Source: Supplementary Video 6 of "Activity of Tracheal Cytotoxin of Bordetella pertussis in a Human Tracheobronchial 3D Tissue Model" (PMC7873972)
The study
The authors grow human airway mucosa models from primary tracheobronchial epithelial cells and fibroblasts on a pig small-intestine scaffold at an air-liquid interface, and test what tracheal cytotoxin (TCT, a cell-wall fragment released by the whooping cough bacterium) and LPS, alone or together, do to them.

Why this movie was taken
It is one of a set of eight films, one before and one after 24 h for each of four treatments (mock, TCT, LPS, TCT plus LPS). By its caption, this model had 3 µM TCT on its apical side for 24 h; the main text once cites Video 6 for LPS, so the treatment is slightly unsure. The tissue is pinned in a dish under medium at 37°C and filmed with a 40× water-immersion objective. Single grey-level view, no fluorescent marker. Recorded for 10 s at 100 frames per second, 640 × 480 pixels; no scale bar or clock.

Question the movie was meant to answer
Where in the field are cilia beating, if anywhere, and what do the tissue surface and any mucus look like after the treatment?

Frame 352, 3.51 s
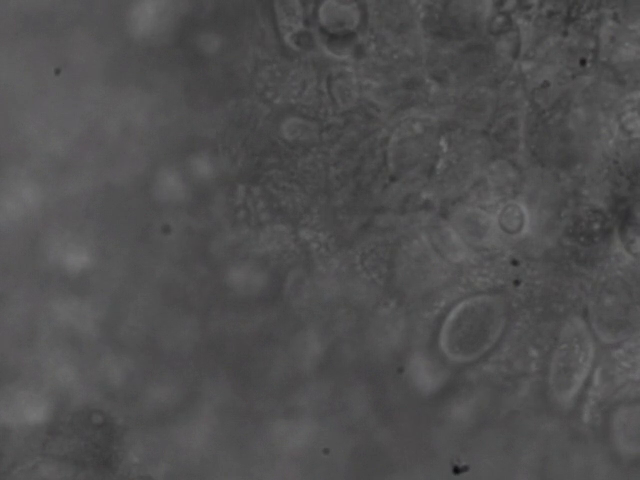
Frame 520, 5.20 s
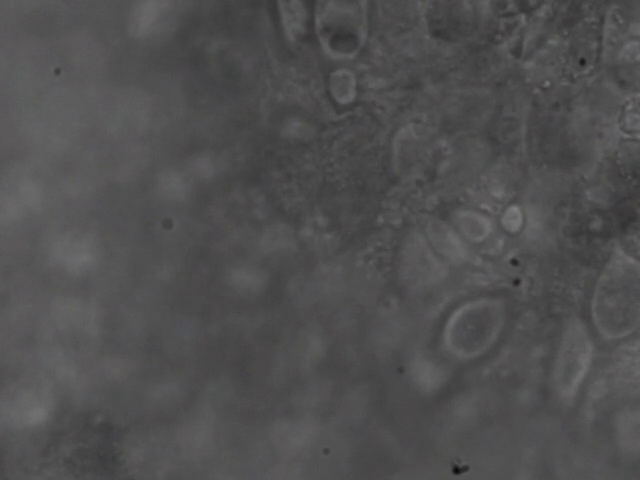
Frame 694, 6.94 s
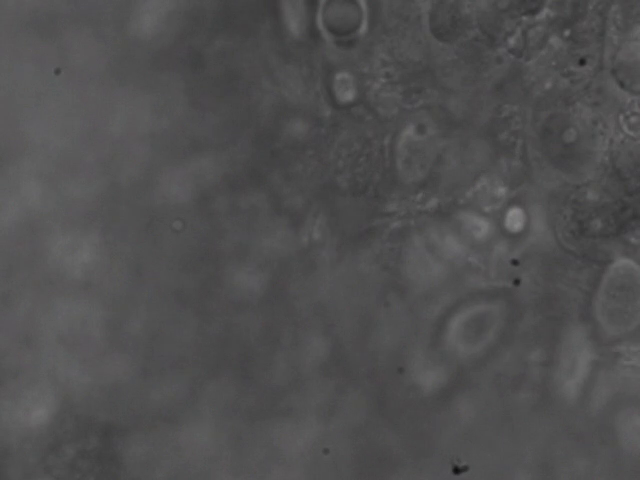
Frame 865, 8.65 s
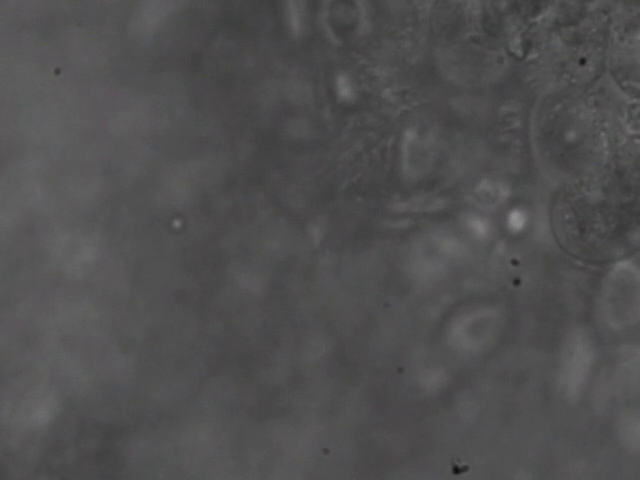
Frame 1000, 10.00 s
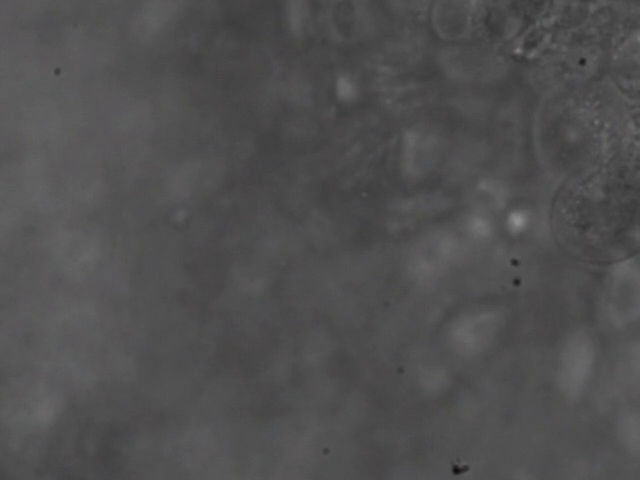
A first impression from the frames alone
A particle rocks at two frequencies along two axes, as if two ciliated patches push it. The particle swings about 6.7 times per second along one axis and 8.2 along the other, matching two patches on the nearby border. Thermal motion would not be periodic. One passive particle may therefore read out two separate cilia-driven flows at once. Inference: the oscillating flow reaches some distance from the tissue, but its directional part is weak here, or mucus holds the particle.

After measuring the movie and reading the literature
One speck rocks to two cilia patches' beats
One speck beside cultured human airway tissue swings at two rates at once, in different directions, and each swing stays in step for seconds with a different nearby patch of beating cilia.

What is missing comes first. This is one particle in one movie. Nothing was switched off or fixed, so cause is untested, and no comparable particle was found in five other movies.

The observation holds. A small round particle left of the in-focus tissue can be followed from about frame 241 to the end as focus drifts. It swings mainly at 6.7 Hz near horizontal and at 8.1-8.2 Hz along a steeper axis. The axes are about 55 degrees apart, the slower one wanders, and early on both rates appear in both coordinates.

Obvious artefacts fail. The file's key-frame jump repeats at 3.33 Hz, whose harmonic is 6.67 Hz, but the particle barely moves at 3.33 Hz and its swing is visible in raw crops. Camera dirt is still, and cells move at other rates.

Two patches beside the particle beat at 6.6-6.7 and 8.1-8.25 Hz, before and during tracking. The slow swing stays in step with the first for about 48 beats; four other patches of similar rate do not. The fast swing locks to the second in both clear windows at nearly one phase. I then asked, across the whole field, which tiles lock strongly in both windows at the same phase. For the slow swing 9 of 27 tiles in its patch pass and 0 of 243 elsewhere; for the fast swing 5 of 24 and 0 of 246. Overlapping tiles and after-the-fact boxes make this support, not a formal test.

Some results go the other way. Small rate fluctuations are not demonstrably shared, and the fast lock slips while the particle is faint. Coherence with the slow patch does not beat a time-shift null, a weak test for such regular signals. Single distant patches can match well in one window.

Inference: two unsynchronised groups of cilia stir the same fluid, and the particle moves with the sum. Net drift is a few pixels per second, small against the swing. A mucus gel holding the particle is not favoured, since its remaining motion grows roughly as diffusion does; a loose strand is not excluded.

The source paper shows beads oscillating in place only after TCT plus LPS, without frequencies or links to patches. Tracer beads near cilia and patches of distinct rate are known, and adding of slow viscous flows is established knowledge. What is left as new is the two-patch assignment for this particle: a tidy case of expected physics. It says nothing about the toxin.

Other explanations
1. Vibration or compression rhythm: under 2%. Two rates with different axes, near-zero 3.33 Hz, still dirt, cells at other rates. For it: 6.67 Hz is a key-frame harmonic.
2. Loose mucus strand or elastic film linking particle and patches: about 13%. For: this paper reports beads oscillating in place after TCT plus LPS. Against: the particle drifts over 20 px and its remaining motion grows roughly as diffusion. At an assumed 0.18 um per pixel, diffusion is about 0.1 um2/s, within a few-fold of a 2 um sphere in water. Not excluded.
3. Accidental match with uncoupled patches: about 4%. For: distant patches can score high by chance (I 0.93 and 0.95; H 0.97 in one window; C 0.987 in one window), and the shift null is not beaten for A. Against: none of these holds one phase in both windows, and the strict test passes 0 of 243 and 0 of 246 tiles elsewhere.
4. Tracking pulled by blurred cilia beneath: under 3%. Motion of several pixels is plain in raw crops.
5. Self-propelled microbe: about 1%. It would not be expected to keep step with two neighbours.

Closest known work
Nearest: PMC7873972 (source; opened): same model, beads oscillating in place after TCT/LPS. Left as new: splitting one particle's motion into two rates and assigning each to a patch by phase.
PMC5510807 (opened, passages): micro-beads as massless tracers of water flow near human nasal cilia. Differs: keeps straight tracks not influenced by distant clusters; steady speed.
PMC7616087 (opened, passages): flow around separate multiciliated cells in Xenopus. Differs: time-averaged; reports low pulsatility (fluctuations under 10%), unlike the strongly oscillating motion here.
PMC9940908 (opened, passages): stable patches of different beat rate. Differs: particles used for flow direction.
PMC12566158 (opened, passages): microspheres for cilia-generated flow; no frequency splitting in passages read.
PMC6197291 (search result only): bead on a single cilium tip.
Nine searches, judged from titles and openings, showed no free particle locked to two patches. The search is limited to PubMed Central.

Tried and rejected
Vibration and key-frame rhythm: rejected. Circular-shift coherence null: not beaten for A (0.91 vs 0.91), beaten for B at the peak (0.94 vs 95% 0.90); weak test for nearly periodic signals. Shared rate fluctuations: negative. Two-window phase-stability scan (a check failed on a script error; a check ran): favourable. Gel holding the particle: not supported, MSD approximate because of filtering. Particle brightness as depth signal: inconclusive. Repeat in five movies: none comparable.

